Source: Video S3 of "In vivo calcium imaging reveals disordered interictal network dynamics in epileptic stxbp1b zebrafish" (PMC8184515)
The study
STXBP1 mutations in people are linked to epilepsy and developmental delay. The authors combine fast confocal calcium imaging with local field potential recordings in stxbp1b mutant larvae and wild-type siblings, 5-7 days post fertilization, and analyse spontaneous activity in periods without seizure-like events.

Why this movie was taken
It is the wild-type sibling example for the single-cell-scale imaging of the optic tectum (the mutant example is a separate movie; the genotype here is inferred from file order). The larva is unpigmented, paralysed and held dorsal side up in agarose, with no drug stimulus described. Neurons express the calcium sensor GCaMP6f under the neurod1 promoter, with mosaic single-cell labelling; grey level is fluorescence, brighter when calcium rises. Single panel, one spinning disk confocal plane, 20x objective. Images were acquired at 20 frames per second in 5 min epochs; the movie plays at 40x speed. No clock or scale bar is visible.

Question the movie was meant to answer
Which neurons and regions of the optic tectum change their calcium signal spontaneously, when, and are any active at the same time?

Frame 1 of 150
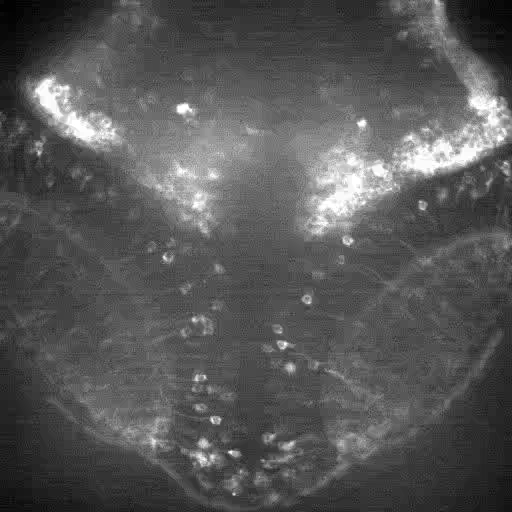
The larval midbrain is seen from above, with its two tectal lobes on either side of the midline. The dense, bright V is probably the cerebellar granule cell layer, where neurod1 is strongly expressed. If so, the hindbrain lies behind it and the tecta extend in front. Tectal periventricular neurons keep their cell bodies near the midline and send a process into the lateral neuropil, where, as known from other work, retinal axons from the opposite eye meet local dendrites and axons. One labelled neuron shows this plan, with a thin process running laterally from near its soma. Many somata appear as rings because GCaMP6f is largely excluded from the nucleus.

When a neuron fires, calcium enters through voltage-gated channels and GCaMP6f brightens. In larval tectum, such spontaneous events can be isolated or shared by assemblies. With no stimulus described, the recording asks which cells and regions do this in a wild-type brain, and whether together. A 5 min epoch over 150 frames puts about 2 s between frames, so brief transients may appear only once.

For now this is a reference state: scattered somata stand out from dim neuropil, and the granule layer is bright, more so on one side. Expression level, focal depth and calcium all set brightness, so one frame cannot show who is active.

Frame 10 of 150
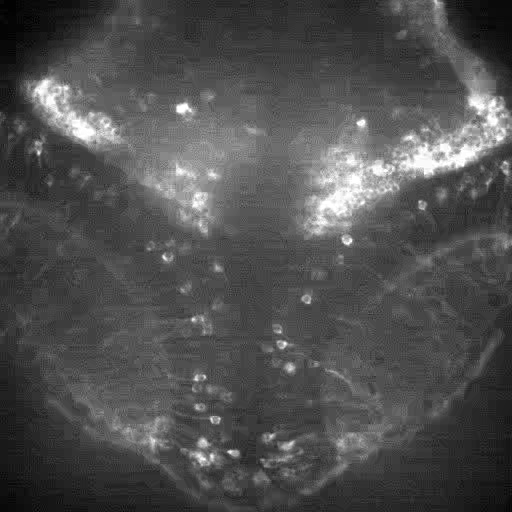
The presumed cerebellar granule cells already raise their calcium together, briefly and weakly, within these roughly 18 s. In frames 2 and 5 the lateral part of the dimmer arm and the far lateral end of the brighter arm each brighten by about 4%, and both are back to rest by the next frame, 2 s later. Steady bright tectal somata do not follow, so a change in illumination is unlikely. At the second rise, a band of hindbrain running back from the far lateral end also brightens. In other work, caudolateral granule cells send axons back into this region (PMC13249537), so it may carry parallel fibre calcium. Shared mossy fibre input, which excites granule cells, would explain a rise on both sides, but its source is not visible.

The tectum is largely quiet. The brightest somata hold their level, which points to high GCaMP6f expression rather than separate bursts, although tonic firing could also keep calcium up. A few faint somata at the end of the tectum farthest from the cerebellum are brighter in the first frame than a few frames later, perhaps the tail of activity that began before the movie. The slow thinning of the haze near the granule cells looks more like bleaching than falling activity.

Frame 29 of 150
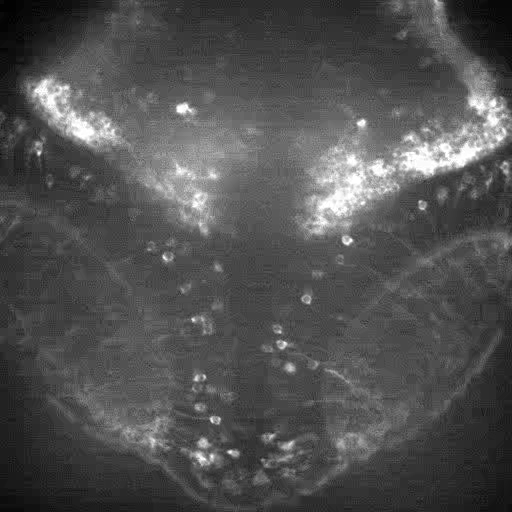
Two granule cells at the tectal edge of the brighter arm fire strongly at the start of this stretch. In frame 11 their GCaMP6f signal jumps by roughly 40 and 60%, and it is back near rest 2 s later, so each probably fired one short burst. The medial haze and the lateral dimmer arm rise by about 3%, but the far lateral end of the brighter arm does not. This is therefore a local recruitment rather than a layer-wide one, as would happen if a few mossy fibres drove a small patch. A soma between the brighter arm's medial and lateral groups also flashes alone in frame 19.

One soma just in front of the brighter arm, probably tectal, gains about 10% with the two granule cells and again in frame 24. The small soma beside the bright cell behind the dimmer arm behaves differently. Its calcium climbs over several frames, stays up about a third above rest, falls, and repeats this between frames 22 and 28, while its bright neighbour holds steady. That fits firing sustained for many seconds rather than single bursts.

The other labelled periventricular somata and both neuropils stay near rest, and the neuron with the lateral process shows no calcium rise in its soma.

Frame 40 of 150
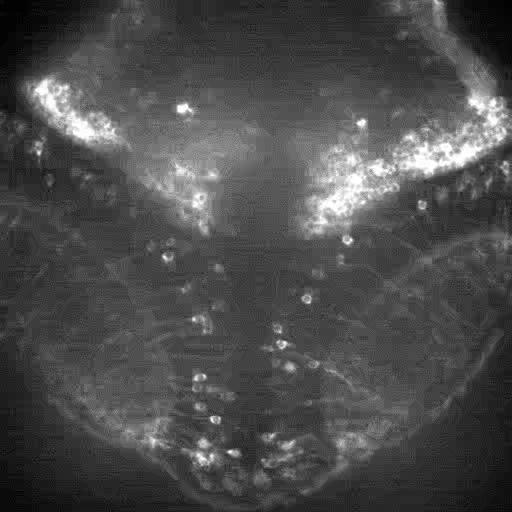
The tectum produces a clear spontaneous event here, in the lobe on the side of the dimmer granule arm. In frame 31 a patch of its outer neuropil, on the half nearer the cerebellum, brightens by about 35%. It is dark again 2 s later, when a second patch, farther toward the front of the same neuropil, rises by about 25% with fainter processes extending toward the midline. One frame later that is gone too. A labelled periventricular soma of the same lobe brightens over the same frames, peaks about 40% above rest in frame 33, just after the second patch, and decays within a few seconds.

Neuropil is where retinal axons meet tectal dendrites, so a compact patch probably reports a local volley of synaptic and dendritic calcium, with the soma as one recruited cell. Retinal azimuth maps along this axis of the tectum (PMC6021757), so a step from one patch to the next could follow something moving past the opposite eye. It could equally be spontaneous drive passing between assemblies. The order could also mislead, because only one image is shown every 2 s.

A faint soma at the front end of the tectum flashes alone in frame 36, by about a third. The granule layer shows no comparable shared rise. The neuropil margin looks faint in frame 40 only because the whole image is dimmer.

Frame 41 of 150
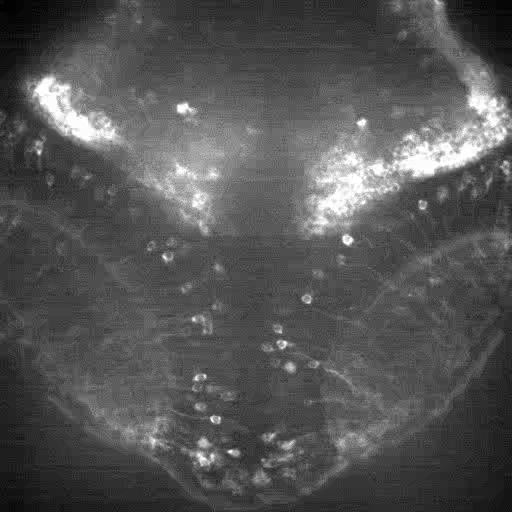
The presumed cerebellar granule cells raise their calcium together here, in the largest shared rise so far. Within about 2 s GCaMP6f gains close to 9% in the lateral part of the dimmer arm and 7% at the far lateral end of the brighter arm, while medial cells gain only about 2%. One of the two edge cells that fired alone in frame 11 fires again, by almost half. Bright tectal somata elsewhere stay flat, so neither illumination nor the sharper picture accounts for the rise. Granule cells share mossy fibre input, and a common volley could depolarise many at once and open voltage-gated calcium channels. Sensory or motor-related drive could supply it even in a paralysed fish, but its source is not visible.

The event is not confined to the cerebellum. The soma just in front of the brighter arm, which had risen with the edge cells before, gains about 20%, and a small spot in the neuropil of that lobe gains about as much. A few tectal elements therefore share the drive, or receive a signal linked to it, while most labelled tectal somata do not change. The neuropil on the other side, active about 20 s earlier, stays quiet.

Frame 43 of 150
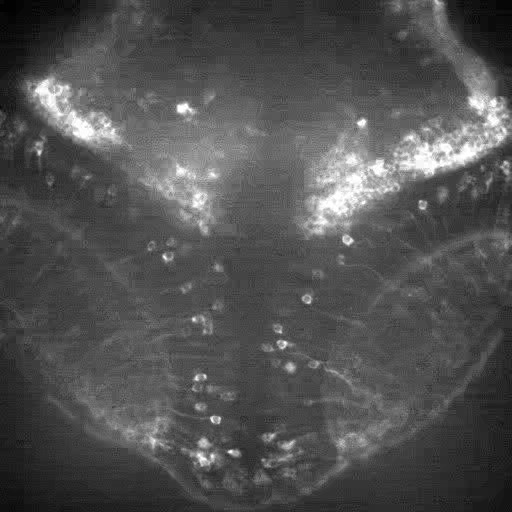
The presumed cerebellar granule cells return to rest almost as fast as they were recruited, which confirms a shared calcium transient. GCaMP6f on both sides of the V is back at its resting level in the first frame after the peak, about 2 s later, and dips only slightly further in the next. In the lateral part of the dimmer arm, the nearly continuous band opens again into ring-shaped somata. In other work, granule cell calcium signals measured with a synthetic dye relax with a time constant of about 1.7 s (PMC5701187), so a decay this quick fits one short volley followed by ordinary clearance, without a need for prolonged firing. The core that stays bright was bright before the event, so it probably reflects strong expression.

The tectal partners decay as well. The soma just in front of the brighter arm loses about half of its rise in the first 2 s and most of the rest by 4 s, and the neuropil spot on that side follows the same course. A slower return than the layer's could mean a larger calcium load or a few more spikes in these elements. The other labelled tectal somata, including the cluster far from the cerebellum, neither rose nor fall.

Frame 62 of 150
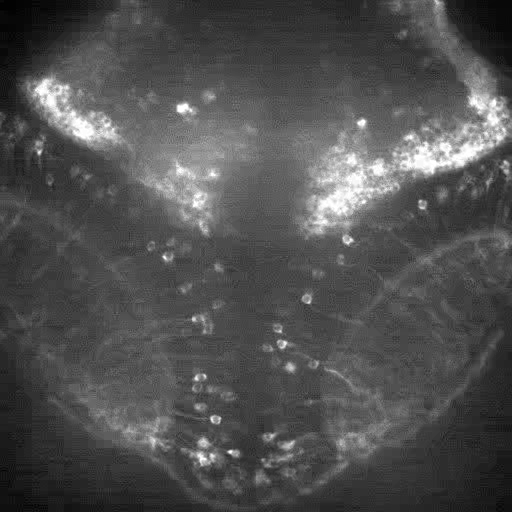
The presumed cerebellar granule cells become active again within a few seconds of recovering, though more weakly. In frame 47, then in frames 49-50 and 53, both sides rise together by about 3-5% and settle in between. This looks like a loose train of small volleys over some 12 s, followed by a long quiet stretch to the end of the interval. It weakens the idea of a single isolated volley and suggests that shared mossy fibre drive can repeat at short intervals.

The first of these bouts recruits the same partners as the large event. The granule cell at the tectal edge of the brighter arm fires, less strongly than before, and the soma just in front of that arm climbs over about 4 s to nearly 20% above rest, then falls. Its repeated pairing with the granule layer makes a shared input more likely than coincidence.

The small soma beside the bright cell behind the dimmer arm switches on around frame 46, drops back by frame 52, then stays about a fifth to a third above rest through the end. Its long plateaus do not track the layer-wide rises, so it probably follows a different input. Other labelled tectal somata and both neuropils show no lasting rise.

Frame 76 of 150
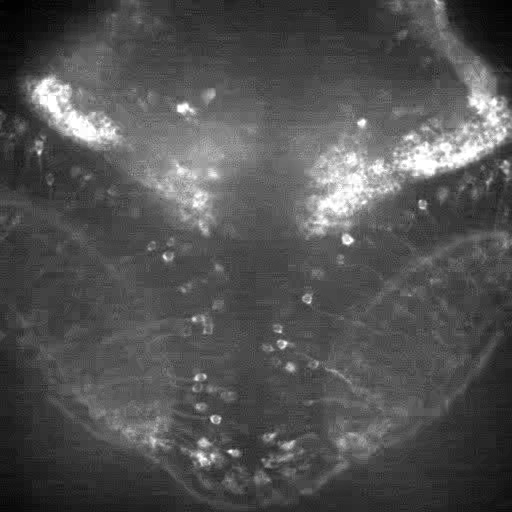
The presumed cerebellar granule cells hold their calcium steady for about 24 s, then rise together in the last frame, some 70 s after the large event. GCaMP6f gains about 6% in the lateral part of the dimmer arm, half as much at the far lateral end of the brighter arm, and the haze across the midline strengthens. The haze may include parallel fibre signal, though out-of-focus somata could produce it. The granule cell at the tectal edge of the brighter arm that fired in the earlier large event fires again. Bright control-like tectal somata stay flat, so compression and illumination do not explain the step.

The tectal partner leads this time. The soma just in front of the brighter arm climbs gradually from about frame 70, steps up in frames 74 and 75, and is nearly 20% above its level before the climb when the granule layer rises. The neuropil spot in the same lobe gains about 15% over the last two or three frames. Activity in these elements before the layer-wide rise argues against their being driven only by the cerebellum. A common input that builds up over seconds would fit better.

The small soma behind the dimmer arm stays on its plateau throughout. Most other labelled tectal somata barely change.

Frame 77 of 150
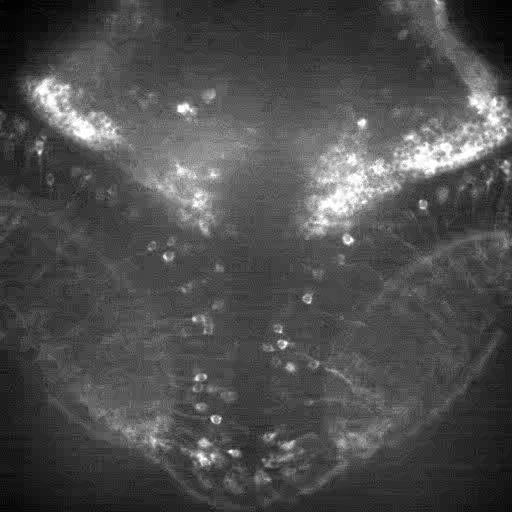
The presumed cerebellar granule cells recover completely within about 2 s, which supports reading the last rise as another shared calcium transient. GCaMP6f on both sides of the V is back at rest, and the haze across the midline falls with it, as expected if that light came from granule cells or their parallel fibres. In the lateral part of the dimmer arm the band breaks back into ring-shaped somata. The core that stays bright is bright at rest too, so it says more about expression than about slow clearance.

The soma just in front of the brighter arm falls back sharply, losing most of its gain in the same step, and the neuropil spot in that lobe loses more than half of its own. Their decline together with the layer strengthens the case that a few tectal elements took part, even though the soma had started to rise some seconds earlier.

The outer neuropil dims on both sides, but so does the whole image, so this is not a fall in tectal calcium. The other periventricular somata, including the cluster far from the cerebellum, hold steady. The small soma behind the dimmer arm keeps its sustained signal, again independent of the layer-wide event.

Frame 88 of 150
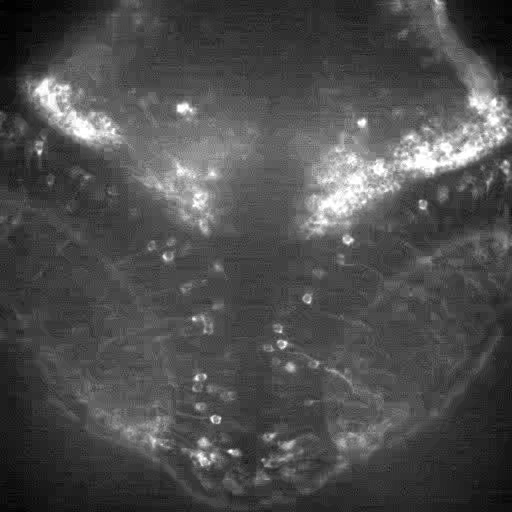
The presumed cerebellar granule cells have another shared calcium event here, longer than the earlier ones. In frames 83-85 GCaMP6f rises by about 5-6% in the lateral part of the dimmer arm and at the far lateral end of the brighter arm, then returns to rest over about 4 s. The soma between the brighter arm's medial and lateral groups fires with it and grows brighter through all three frames, to about 40% above rest. Input that lasts for several seconds, or closely spaced volleys, would fit this better than one brief volley. Unlike at the previous event, the soma just in front of the brighter arm does not join.

A tectal neuron then becomes active on its own. A small, usually faint soma in the cell layer between the dimmer arm and the neuropil brightens by about a third in frame 86 and two thirds in frame 87, then drops to near rest in frame 88. It starts as the granule layer recovers, so any link between them is uncertain.

The small soma beside the bright cell behind the dimmer arm leaves its long plateau between frames 77 and 81. Its bright neighbour stays in focus and steady, so its calcium probably fell as sustained firing stopped. The other labelled tectal somata hold steady.

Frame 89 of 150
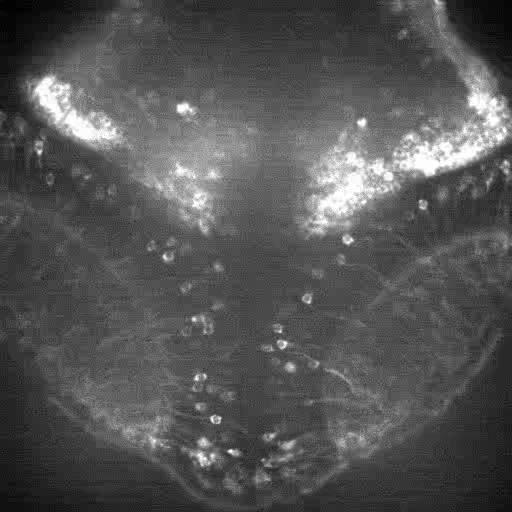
The presumed cerebellar granule cells raise their calcium together again within about 2 s, only about 8 s after the previous rise ended and 26 s after the one before that. GCaMP6f gains 5-7% in the lateral part of the dimmer arm and at the far lateral end of the brighter arm, and the haze across the midline rises by almost 4%. Medial granule cells gain only about 2%. The picture sharpens at the same step, but steady bright tectal somata do not brighten with it, so the rise is not just a refresh of the image.

Between the brighter arm's medial and lateral groups, the soma that fired a few seconds earlier stands out again as a filled disc, about 40% above rest. It is therefore recruited repeatedly, and strongly, by whatever drives the layer. The granule cell at the tectal edge that fired in frames 41 and 76 stays silent, so successive shared events do not engage the same granule cells.

The labelled tectal somata, including the one that had just fired near the dimmer arm, are at rest in this frame. Neither they nor the soma just in front of the brighter arm join in.

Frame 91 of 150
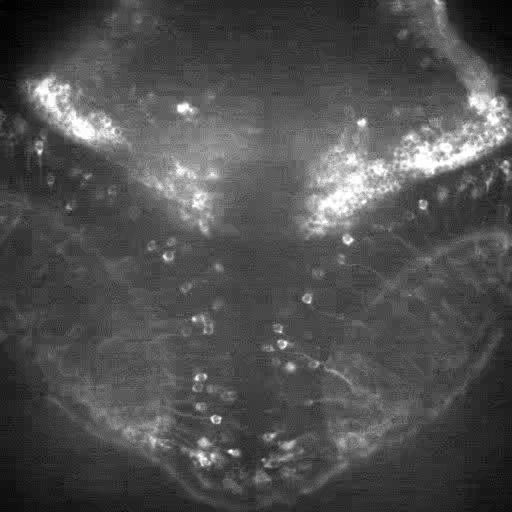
The presumed cerebellar granule cells recover from the shared rise over about 4 s, and the two sides differ slightly. The far lateral end of the brighter arm is back at rest within the first 2 s, while the lateral part of the dimmer arm keeps a little under half of its gain until the following frame. The two sides may lose their mossy fibre drive, or clear calcium, at slightly different rates, though sampling every 2 s is coarse. The soma between the brighter arm's groups is already lost in the mottled background one frame after the peak, so its burst was brief.

The tectal neuron near the dimmer arm fires again. Its small soma begins to brighten in frame 90 and reaches about 40% above rest in frame 91. This is the same cell that flashed about 8 s earlier, so it is a neuron bursting repeatedly rather than a passing spot. It rises while the granule layer is falling, which argues against direct coupling to the layer-wide events.

A small spot in the neuropil of the other lobe also brightens by about 10%, again after the granule cell peak. The remaining labelled periventricular somata, including the cluster far from the cerebellum, stay steady.

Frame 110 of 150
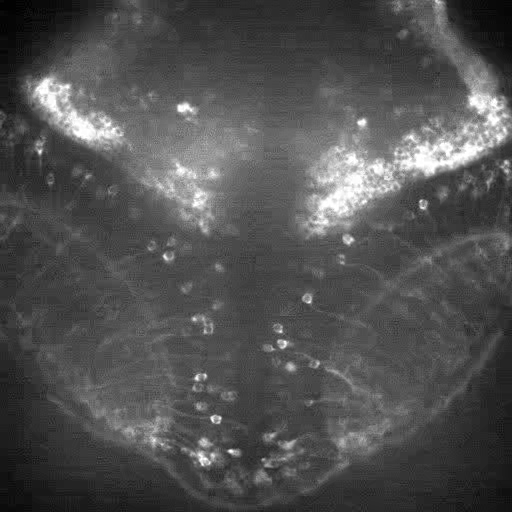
One tectal neuron keeps bursting through much of these roughly 38 s. The small soma between the dimmer arm and the neuropil brightens again by about 40% in frame 95. From frame 98 it climbs steadily for about 12 s to three quarters above rest in frame 104, and then decays over several frames. Repeated bursts, then a ramp, suggest summed calcium from a train of spikes. No other labelled tectal soma follows it, so it is an isolated active cell as far as the labelling shows. A small spot in the neuropil of the other lobe is also about 10% up in frames 92-94.

The presumed granule cells are not at rest either. Both sides of the V rise together in frames 98, 100, 104 and 107, by about 3-5% in the lateral part of the dimmer arm and 5-7% at the far lateral end of the brighter arm, each lasting a single frame. The soma between the brighter arm's groups fires strongly at the first two. Common input therefore arrives in a rapid cluster, with gaps of 4-8 s. The peak of the tectal cell coincides with one of these events, but its rise began well before.

The small soma behind the dimmer arm has another plateau, between about frames 91 and 99, independent of both.

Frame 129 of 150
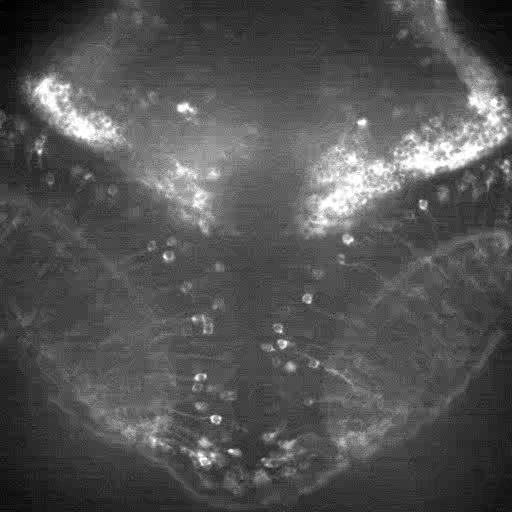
The presumed cerebellar granule cells are mostly quiet over this 38 s, with a clear shared rise in frame 115 and two weaker ones near the end. In frame 115 GCaMP6f gains about 4% in the lateral part of the dimmer arm and 5-6% at the far lateral end of the brighter arm, and both fall back within 2 s. About 20 s of real rest follow, when neither side departs from its baseline. Rises of about 3% on both sides then come in frames 126 and 128. The soma between the brighter arm's groups fires strongly with the first of these, as it has with several earlier events. Irregular, clustered mossy fibre drive fits this better than a single isolated volley or a rhythm.

At the tectal edge of the brighter arm, another granule-layer soma begins to brighten from about frame 125. It climbs over several frames rather than flashing.

The small soma beside the bright cell behind the dimmer arm is active once more, briefly, around frames 124-127.

The tectal neuron that had been bursting near the dimmer arm is now silent. The other labelled periventricular somata, including the cluster far from the cerebellum, also hold their calcium signal, and neither neuropil rises as a region.

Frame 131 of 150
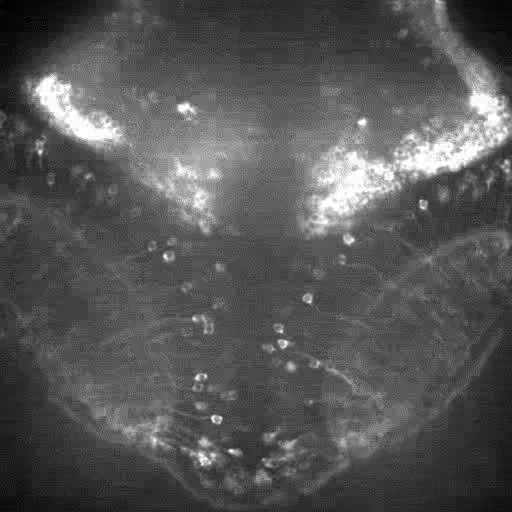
The presumed cerebellar granule cells rise together in the strongest shared event of the movie so far, a few seconds after two weak ones. In the first 2 s step, GCaMP6f gains about 6% in the lateral part of the dimmer arm and 9% at the far lateral end of the brighter arm. The second step adds to both, to nearly 9 and 10%, while haze spreads across the midline. A rise sustained over two frames suggests input that lasts for seconds or recruits more cells. The haze may include parallel fibre calcium, though out-of-focus somata could also supply it.

Between the brighter arm's medial and lateral groups, the soma that has fired with many of these events is bright in both frames, almost 40% above rest. At the tectal edge of the same arm, the soma that began to brighten a few seconds ago keeps climbing, to about 40% above rest. Its slow, continuous rise contrasts with the abrupt rise of the layer, so it may be driven by a separate, more prolonged input.

The labelled tectal somata do not join. The soma just in front of the brighter arm, which rose with the large events in frames 41 and 76, stays at rest, so a strong granule cell event does not by itself recruit it.

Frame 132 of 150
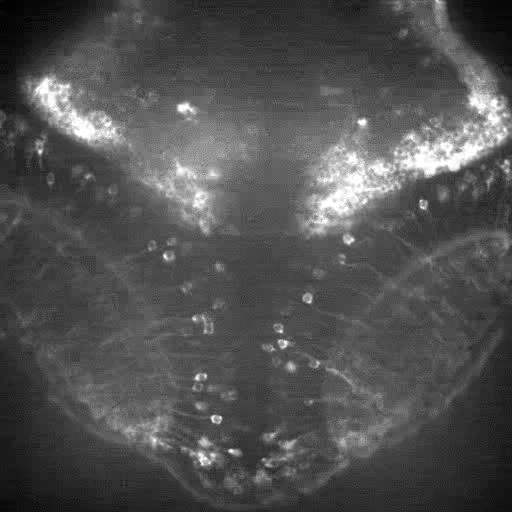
The presumed cerebellar granule cells are back at rest on both sides within about 2 s, which completes a shared calcium transient. GCaMP6f falls fully in the lateral part of the dimmer arm, where the nearly solid band opens again into ring-shaped somata, and by a similar amount at the far lateral end of the brighter arm. The haze across the midline goes with it, as expected if that light came from granule cells or parallel fibres. The core that remains bright is bright at rest, so it does not show incomplete clearance. The soma between the brighter arm's groups also drops to rest, so its burst ended with the layer-wide event.

One cell does the opposite. The soma at the tectal edge of the brighter arm goes on brightening, to nearly half above rest, while all its neighbours dim. Its calcium is therefore not simply left over from the shared event. It must still be firing, or be held depolarised by an input of its own.

The labelled tectal somata, including the cluster far from the cerebellum and the soma just in front of the brighter arm, hold steady. This event passes without a visible tectal partner, unlike some of the earlier ones.

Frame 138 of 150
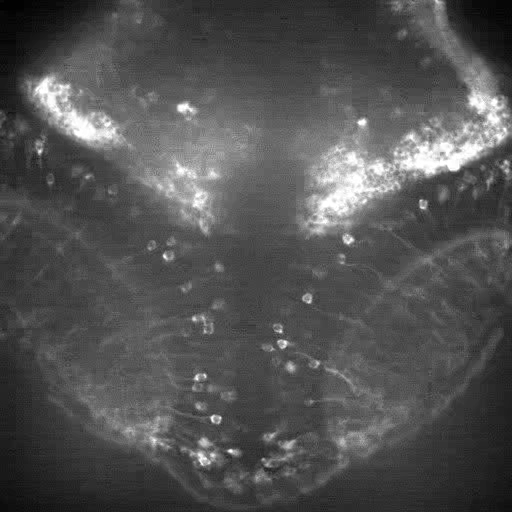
One cell in the presumed granule layer holds its calcium high for this whole stretch while the layer around it rests. The soma at the tectal edge of the brighter arm, which had been brightening gradually, reaches about 60% above rest in frame 133 and stays on that plateau through frame 138. GCaMP6f decays within seconds once firing stops, so the cell is probably firing persistently, or sits near the top of what the image can show. Movement into focus is an alternative, but the neighbouring cells stay sharp and unchanged. In other work, some granule cells give tonic responses that outlast single volleys (PMC11255392), so this behaviour would not be unusual for the cell type.

The rest of the granule layer is flat over these roughly 12 s. Neither the lateral part of the dimmer arm nor the medial group of the brighter arm rises or falls beyond small fluctuations, so recovery from the last shared event was already complete at the start. The small changes in haze and fullness follow changes in overall image brightness.

The labelled tectal somata, including the cluster far from the cerebellum, hold steady, apart from a slight rise in the last frame in the soma just in front of the brighter arm.

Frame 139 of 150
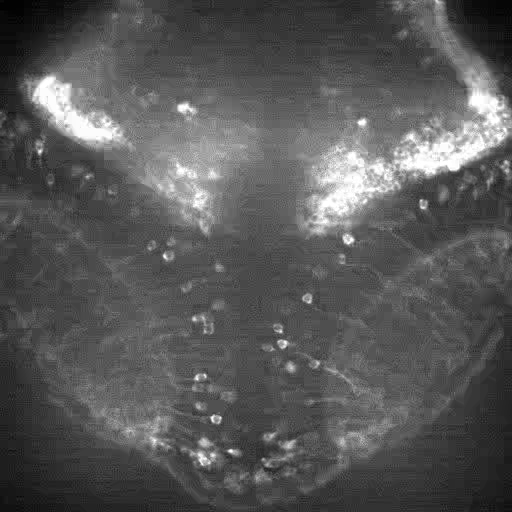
The presumed cerebellar granule cells rise together again within about 2 s, 16 s after the last peak. GCaMP6f gains about 8% on both sides, in the lateral part of the dimmer arm, where rings merge into a nearly solid band, and at the far lateral end of the brighter arm. The haze across the midline strengthens by about 3%, while the medial groups gain 1% or less. The whole image is somewhat brighter and blockier here, but the rise exceeds that change and steady tectal somata do not share it. Lateral granule cells on both sides may therefore receive the stronger mossy fibre drive, although near-saturated cells have less room to show a rise. The soma between the brighter arm's groups fires too, while the edge cell simply keeps its plateau.

Tectal partners return at this event. The soma just in front of the brighter arm, which had started to rise 2 s earlier, reaches about 14% above rest, and the neuropil spot in the same lobe gains about 10%. They joined in frames 41 and 76 but not in frame 131, so their recruitment varies from one event to the next. The other labelled tectal somata, including the cluster far from the cerebellum, hold steady.

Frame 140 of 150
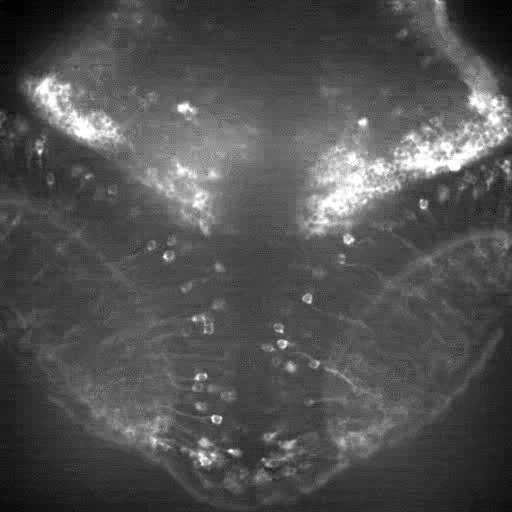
The presumed cerebellar granule cells return fully to rest within about 2 s, so this is another brief shared calcium transient. GCaMP6f falls by equal amounts in the lateral part of the dimmer arm and at the far lateral end of the brighter arm. The picture sharpens at the same step and helps separate the rings, but sharpening alone would not lower the summed light on both sides. A little extra haze may linger across the midline, at about a third of its peak.

The tectal partners fall at the same time. The soma just in front of the brighter arm loses most of its gain within 2 s, and the neuropil spot in that lobe loses about half of its own. Rise and fall together with the granule cells make shared drive to these elements more likely than coincidence, though which region leads cannot be told at this sampling.

The soma at the tectal edge of the brighter arm stays on its plateau, unaffected by the beginning and end of the shared event. It therefore remains under a separate influence. The remaining labelled tectal somata, including the cluster far from the cerebellum, hold steady.

